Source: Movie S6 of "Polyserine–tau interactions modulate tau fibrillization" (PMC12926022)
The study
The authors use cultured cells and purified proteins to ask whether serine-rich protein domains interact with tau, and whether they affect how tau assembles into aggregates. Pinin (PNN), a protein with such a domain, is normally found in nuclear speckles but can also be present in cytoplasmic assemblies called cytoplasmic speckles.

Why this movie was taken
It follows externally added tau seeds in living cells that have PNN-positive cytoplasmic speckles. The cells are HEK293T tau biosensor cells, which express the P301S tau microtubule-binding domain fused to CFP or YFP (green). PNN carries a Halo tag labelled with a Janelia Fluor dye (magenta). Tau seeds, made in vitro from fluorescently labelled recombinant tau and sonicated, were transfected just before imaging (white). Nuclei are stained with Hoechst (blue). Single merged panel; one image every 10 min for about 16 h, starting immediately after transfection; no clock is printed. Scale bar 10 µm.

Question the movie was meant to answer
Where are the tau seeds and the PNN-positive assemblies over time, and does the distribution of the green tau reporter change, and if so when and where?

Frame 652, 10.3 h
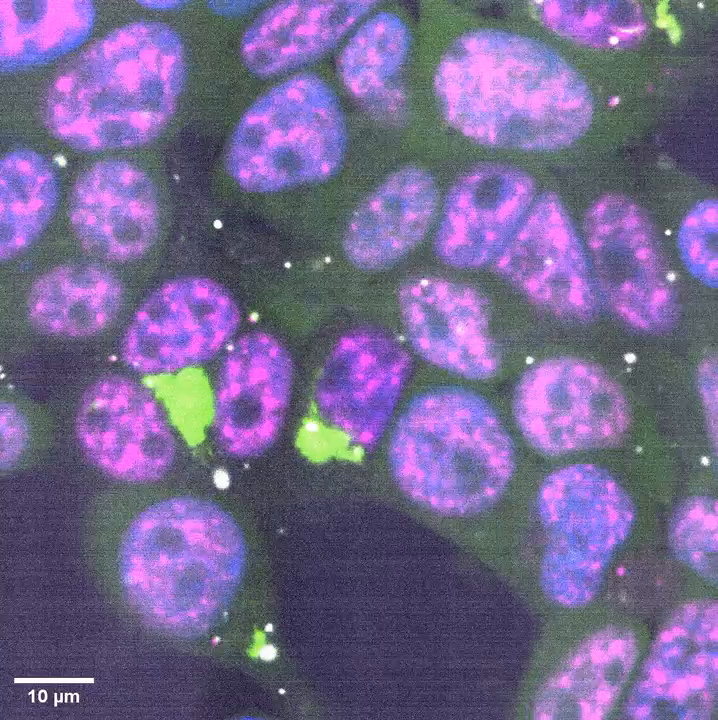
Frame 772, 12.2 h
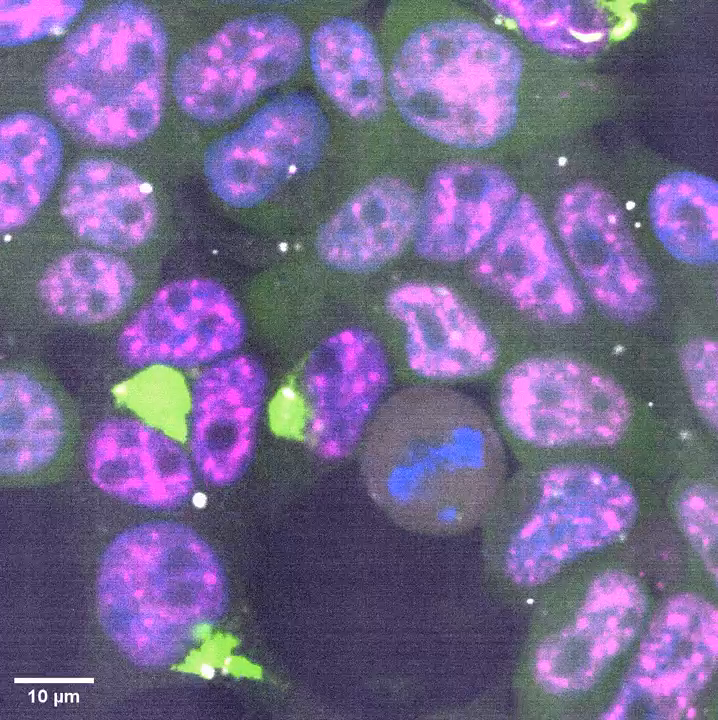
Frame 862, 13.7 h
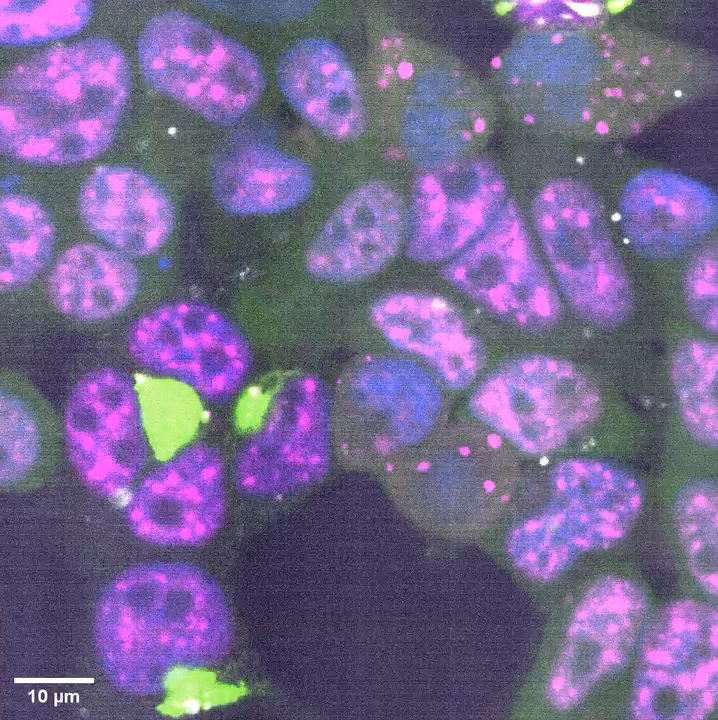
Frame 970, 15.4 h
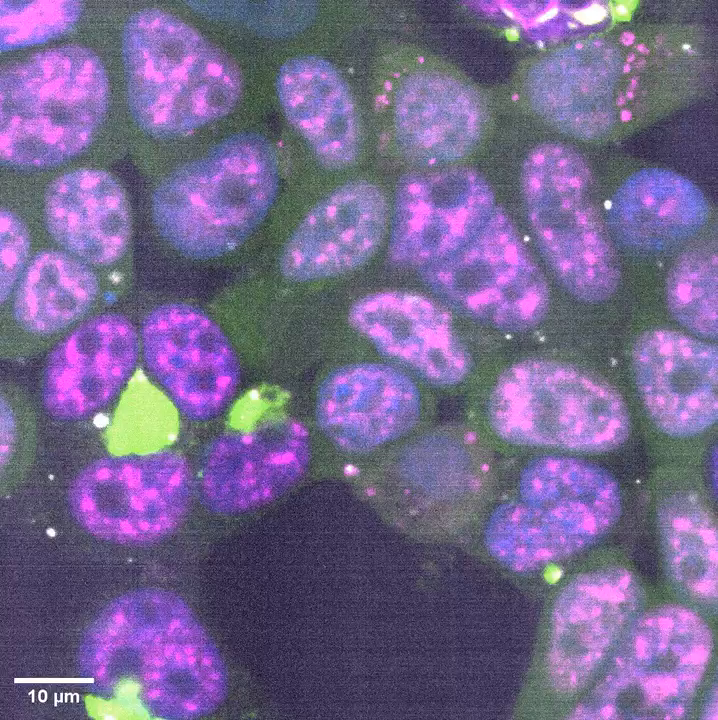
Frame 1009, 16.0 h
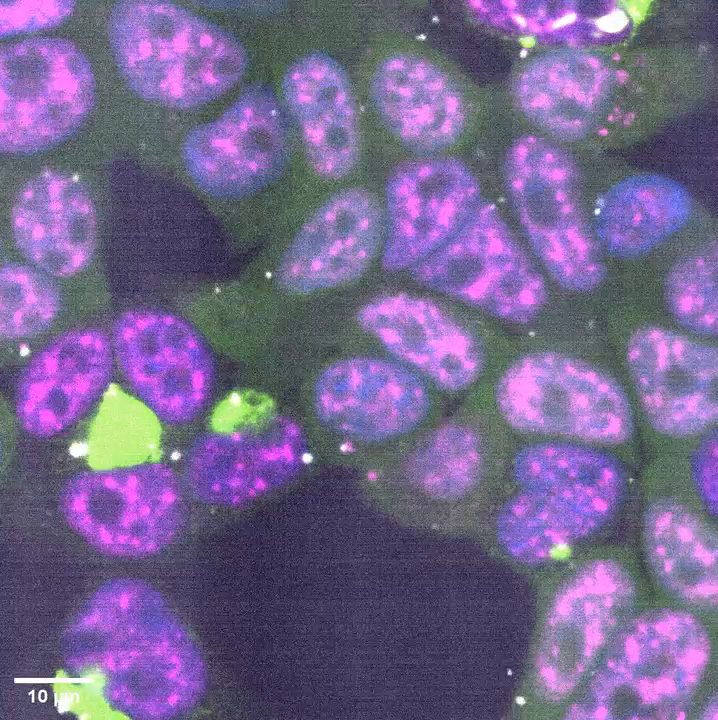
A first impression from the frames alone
Inclusion and nuclei turn together, in the same direction in all three converted units. Seen: in the three-nucleus group, the seed-marked inclusion corner that points left at 12.2 h points up by 16.0 h. A second seed-marked corner moves from upper right (12.8 h) to lower right (15.1 h). The nucleus with the large nucleolus goes from the right side to below the inclusion, and the lower-left nucleus rises. This is roughly a quarter turn clockwise, with the inclusion as hub. In the first converting cell the inclusion lies below its nucleus at 9.1 h, beside it at 11-12 h and above it by 16.0 h, about a half turn the same way. In the lower cell the inclusion shifts less, from lower right to lower left of the nucleus. A nearby unconverted nucleus pair keeps its orientation, so the whole field is not rotating. The notes only said that nuclei shift around the inclusion. Inference: the inclusion may be coupled to the nuclei and centrosome or microtubules, or these neighbours may be caught in a local swirl of the colony. A shared handedness in three units could be chance.

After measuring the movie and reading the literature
Tau clumps and nuclei slowly turn together
In one movie, two of three units with tau clumps turned measurably clockwise along with their nuclei, but clumps in sister movies turned the other way or stayed put, and nuclei without clumps can turn almost as far, so this looks like ordinary cell movement.

The tests that matter came out mostly against a special effect. The clockwise sense is shared by 0 of 2 other movies measured, nuclei without clumps can turn as far, and clump and nucleus turn together rigidly in only 1 of 3 measurable units. The cause cannot be tested in these data.

What is seen: after removing repeated frames, 2 of 3 units turn clockwise by tracking; the third, the lower cell, does so by eye only with its clump cut by the image edge. In the first converting cell the line from clump to nucleus swings 156 degrees, the half turn the first reader described, but the nucleus spins only 63 to 82, so the clump slides round it. The three-nucleus group turns about 60 degrees: lines between nuclei rotate -66, -75 and -42, and the nuclei spin -56 to -75 with the clump masked. It is not a steady wheel; one nucleus first travelled about 60 degrees the other way.

The field does not rotate. Adjacent clump-free pairs changed bearing by at most 11 degrees late in the movie. Seven clump-free nuclei spun 36 degrees or less while four beside clumps spun 58 to 82. That contrast favours an effect of tau, but the four nuclei are two units on one colony edge, and a second tracker gave control excursions up to 58.

Wider controls weaken it. Earlier in the movie, clump-free nuclei spun +49, -33, +55, +67, +8 and -12. In Movie S5 one clump-free nucleus spun about +50 to +53 and another +38 to +82, while a nucleus with a clump spun +14 to +21. The other S5 clump moved 162 degrees counter-clockwise, partly over its nucleus, whose own spin was +29 to +57 once the clump was masked; an unmasked value of +157 was an artefact. In S4 a clump went counter-clockwise and partly back on a sparse track.

The best reading is ordinary rotation and rearrangement in a moving colony, with the clump partly carried and partly slipping. A shared clump binding three nuclei is possible on 1 of 1 case. Motors, centrosome and microtubules are untested.

Nothing I found in the paper addresses this; Figs 1, S2 and S3 show no angles. The nearest paper opened, PMC12934672, describes aggregate coalescence and perinuclear rings in the same cells, without rotation in the passages read. The remaining value is a caution about reading clump position over time.

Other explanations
1. Clump and nuclei mechanically coupled and turned as one body: about 10%. FOR: 1 of 3 measurable turning units, the trio, whose spin (-56 to -75) matches the turning of lines between its nuclei (-66, -75, -42). AGAINST: the other 2 slip (first cell -156 against -63 to -82; S5 right +162 against +29 to +57).
2. Local swirl: part of the best explanation and not separable. Against a wide swirl: adjacent control pairs changed by at most 11 deg after t78.
3. Tau conversion increases nuclear spin: about 7%. FOR: same-time contrast. AGAINST: early null; S5 left converted nucleus +14 to +21, less than S5 clump-free nuclei u1 and u2; S4 converting elongated nucleus +13 net.
4. Fixed handedness: under 3%; 0 of 2 other movies agree.
5. Artefact: whole-field rotation excluded. A spin of +157 for the S5 right nucleus was an artefact of the bright clump, exposed by masking. That clump also crosses over its nucleus (frame 801), so +162 is not purely in-plane.

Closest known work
PMC12934672, opened (passages): nearest. Same HEK293T tau biosensor system, live: cytoplasmic aggregates coalesce, then perinuclear ring and nuclear aggregates. No rotation in the passages returned; what is left as new is only the angular measurements here. PMC3972233, not opened: nuclear motility in glioma cells, cytoskeleton dependent; same class of movement, no tau. PMC3527391, not opened: perinuclear aggresomes at the microtubule organising centre. That nuclei rotate in culture is established knowledge; checks returned no direct paper, so none is cited as read.

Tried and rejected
Needed tests. Against the claim: same handedness elsewhere (0 of 2 movies); less spin without clumps (fails in the early part, a check, and in S5); rigid co-rotation (1 of 3 units). Not possible: cause, without markers or inhibitors; S4 upper-right nuclear spin (track lost after one step) and four of six S4 controls, which were lost early. Rejected: S5 right spin of +157 (clump artefact); lower-cell spin (mask dependent); checks (wrong size limits or drift); a check (no output); first S4/S5 spin attempt (no tracks).

